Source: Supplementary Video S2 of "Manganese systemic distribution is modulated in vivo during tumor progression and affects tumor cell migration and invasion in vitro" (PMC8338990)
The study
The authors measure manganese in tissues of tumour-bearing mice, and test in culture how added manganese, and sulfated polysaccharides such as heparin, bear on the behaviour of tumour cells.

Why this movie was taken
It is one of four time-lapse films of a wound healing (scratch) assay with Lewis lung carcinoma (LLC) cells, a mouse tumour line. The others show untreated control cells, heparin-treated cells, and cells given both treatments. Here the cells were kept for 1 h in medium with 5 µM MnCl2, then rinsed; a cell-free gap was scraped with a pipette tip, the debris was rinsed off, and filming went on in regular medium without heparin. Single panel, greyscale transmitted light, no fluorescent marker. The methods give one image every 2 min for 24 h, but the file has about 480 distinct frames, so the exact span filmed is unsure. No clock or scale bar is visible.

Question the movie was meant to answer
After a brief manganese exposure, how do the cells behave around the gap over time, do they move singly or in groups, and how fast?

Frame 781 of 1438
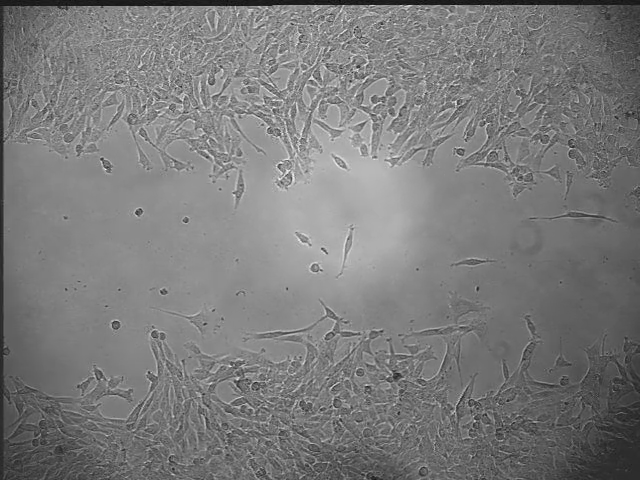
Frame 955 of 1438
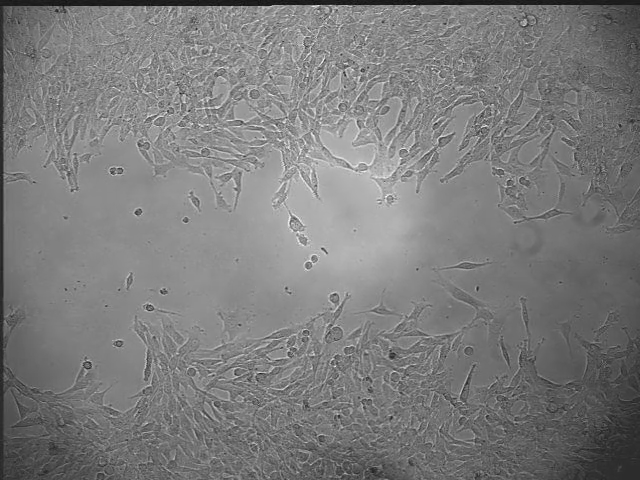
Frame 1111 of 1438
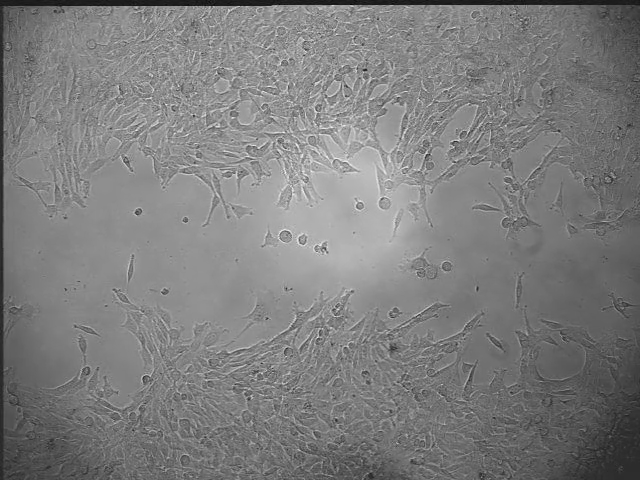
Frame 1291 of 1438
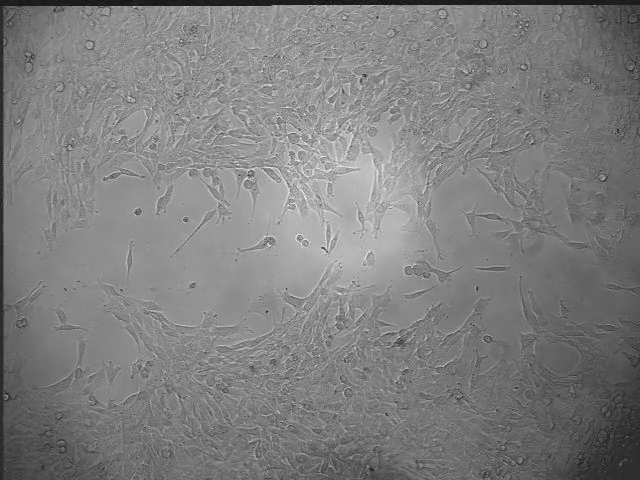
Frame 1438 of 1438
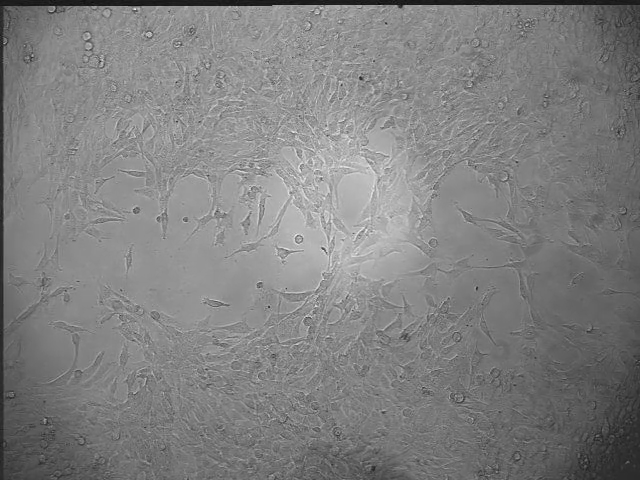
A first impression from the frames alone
A large, ruffled lead cell stays rounded unusually long, then becomes multi-lobed. Seen: the tip cell is broad and granular (822 to 955), loses its tether, and rounds by about 1068 into a sphere clearly larger than the neighbouring round stray. It is still round or oval at 1232 and lobed at 1291 and 1314, with perhaps more than two lobes, before spindles lie there at 1355. Rounding spans roughly 200 frames, about 2 h or more if distinct images are 2 min apart. Inference: delayed mitosis, multipolar division or slippage in a large, possibly polyploid cell that had been acting as leader. A touching neighbour makes the daughter count uncertain. The notes call it only a probable late division.

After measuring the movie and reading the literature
Oversized lead tumour cell divides slowly into two
One tumour cell that had been at the tip of a group moving into the gap, about twice the estimated volume of ordinary dividing cells, stayed round longer than 10 of 11 other cells read in the film, passed briefly through a three-lobed stage and ended as two daughter cells; why it was slow is untested.

What cannot be tested comes first. The film has no DNA, spindle or membrane label, so ploidy, the start of mitosis and the number of spindle poles are unknown, and only one other film, heparin without manganese, was measured. 

The first reader's description of this one cell holds. At full image rate the cell at the tip of the central upper bundle is broad and ruffled, breaks away on a thin tether, reshapes for a while, and is a smooth sphere by about frame 1090. It turns oval after 1201, shows a cleft at 1258, contracts and blebs, and has three lobes at 1294-1318. 

The stills could not show the ending. The two smaller lobes merge, and from 1327 to 1345 two spreading cells are joined by a thin bridge that then parts. The flat neighbour is separate throughout. The cell therefore completed a division into two. Slippage and a stable three-way division are excluded; a three-way attempt with one regressing furrow, or a two-way division with large blebs, both fit. 

The cell is large and slow. Its radius is 6.08 pixels against a median of 4.8 for nine ordinary rounded cells, about twice the volume by inference. It stays smooth and round for 56 images, longer than 10 of 11 other cells read in this film; the ten clear divisions have a median of about 20 images. Time labels on Fig. 4c imply about 3 minutes per image, hence 2.8 h against 1 h. 

Several results go against a simple size story. Of three large cells followed to cleavage or lobing, 2 of 3 were slow, and the one as large as the focal cell was near normal. An ordinary-sized cell took 37 images. Published untreated tetraploid cells divide as fast as diploids (PMC10257419). Some of the delay may be rounding before mitosis. 

Nothing ties the event to manganese: in the heparin film without it, two very large cells stayed round for long and re-spread without visible division, while a third large cell cleaved. The link to leadership rests on one cell. 

The paper takes collective migration and speed from these films; I found no account of division. Multipolar division of tetraploid cells is established (PMC3208627). What is left as new is one unlabelled example at a strand tip: a new case of a known kind, of modest interest.

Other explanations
1) Abortive tripolar division, one furrow regressing to leave a binucleate daughter: the merging of two small lobes at 1318-1324 fits; nuclei not visible. 0.35. 
2) Two-way division with large blebs, the third lobe being a bleb: a pale bulge collapses at 1276-1282. About 0.5; not separable from 1 here. 
3) Non-mitotic rounding after detachment, then ordinary mitosis: the ruffled phase 1021-1084 looks non-mitotic and the neighbouring stray also stays round and ruffled long before dividing; against, the smooth sphere alone lasts 56 images. About 0.4 for a substantial part of the delay. 
4) Lobes belong to the neighbour: rejected; it is a separate flat spindle 1294-1351. 
5) Slippage or death: rejected by the bridge and two spread daughters. 
6) Manganese effect: no support; large cells stay round long in the heparin film without Mn, but rates were not compared. 
7) Light or late-culture stress: not excluded.

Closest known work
Nearest opened: PMC3208627 (passages): live imaging of human and mouse tetraploid cells; p53 abnormality promotes multipolar mitosis. Same: division of tetraploid cells with possible multipolarity. Differs: known tetraploids with spindle and centrosome staining; here ploidy is only guessed from size. 
PMC10257419 (opened, passages): untreated diploid and tetraploid HAP1 mitoses last 34 and 30 min; drug-treated tetraploids are much delayed. Differs: the delay needs a drug, and it speaks against size or ploidy alone as the cause here. 
Not opened, search openings only: PMC6721694 (multipolar divisions of heat-induced polyploid cells); PMC4891019, PMC5355243 (cytokinesis regression, multipolar division after asbestos); PMC10531202 (tetraploid cancer cells more motile); PMC13325660 (spontaneous viable multipolar mitosis). 
Left as new: only that one such division, without drug, was by a cell that had been at the tip of a migrating LLC strand.

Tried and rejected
Repeated or spliced frames: none found. Slippage, death and neighbour's lobes: rejected. Uniqueness of the long rounding: rejected. Size as sufficient cause: rejected by the 6.03 px cell. Manganese-specific: no support. Circle tracking (a check timed out; 16, 20) put the focal cell among the three longest tracks, but debris and ruffled cells also score and tracks break, so durations were read by eye. A rounded cell near (391,386), 403-661, looked like another slow mitosis but shrank to a dark remnant, probably death. A blinded, complete census of mitoses in all four films was not done. Side sighting, n = 1: the stray beside the focal cell cleaves at 1291 and is one round body from 1345 to the end, radius 4.55 before and 4.40 after; failed cytokinesis or two stacked daughters.

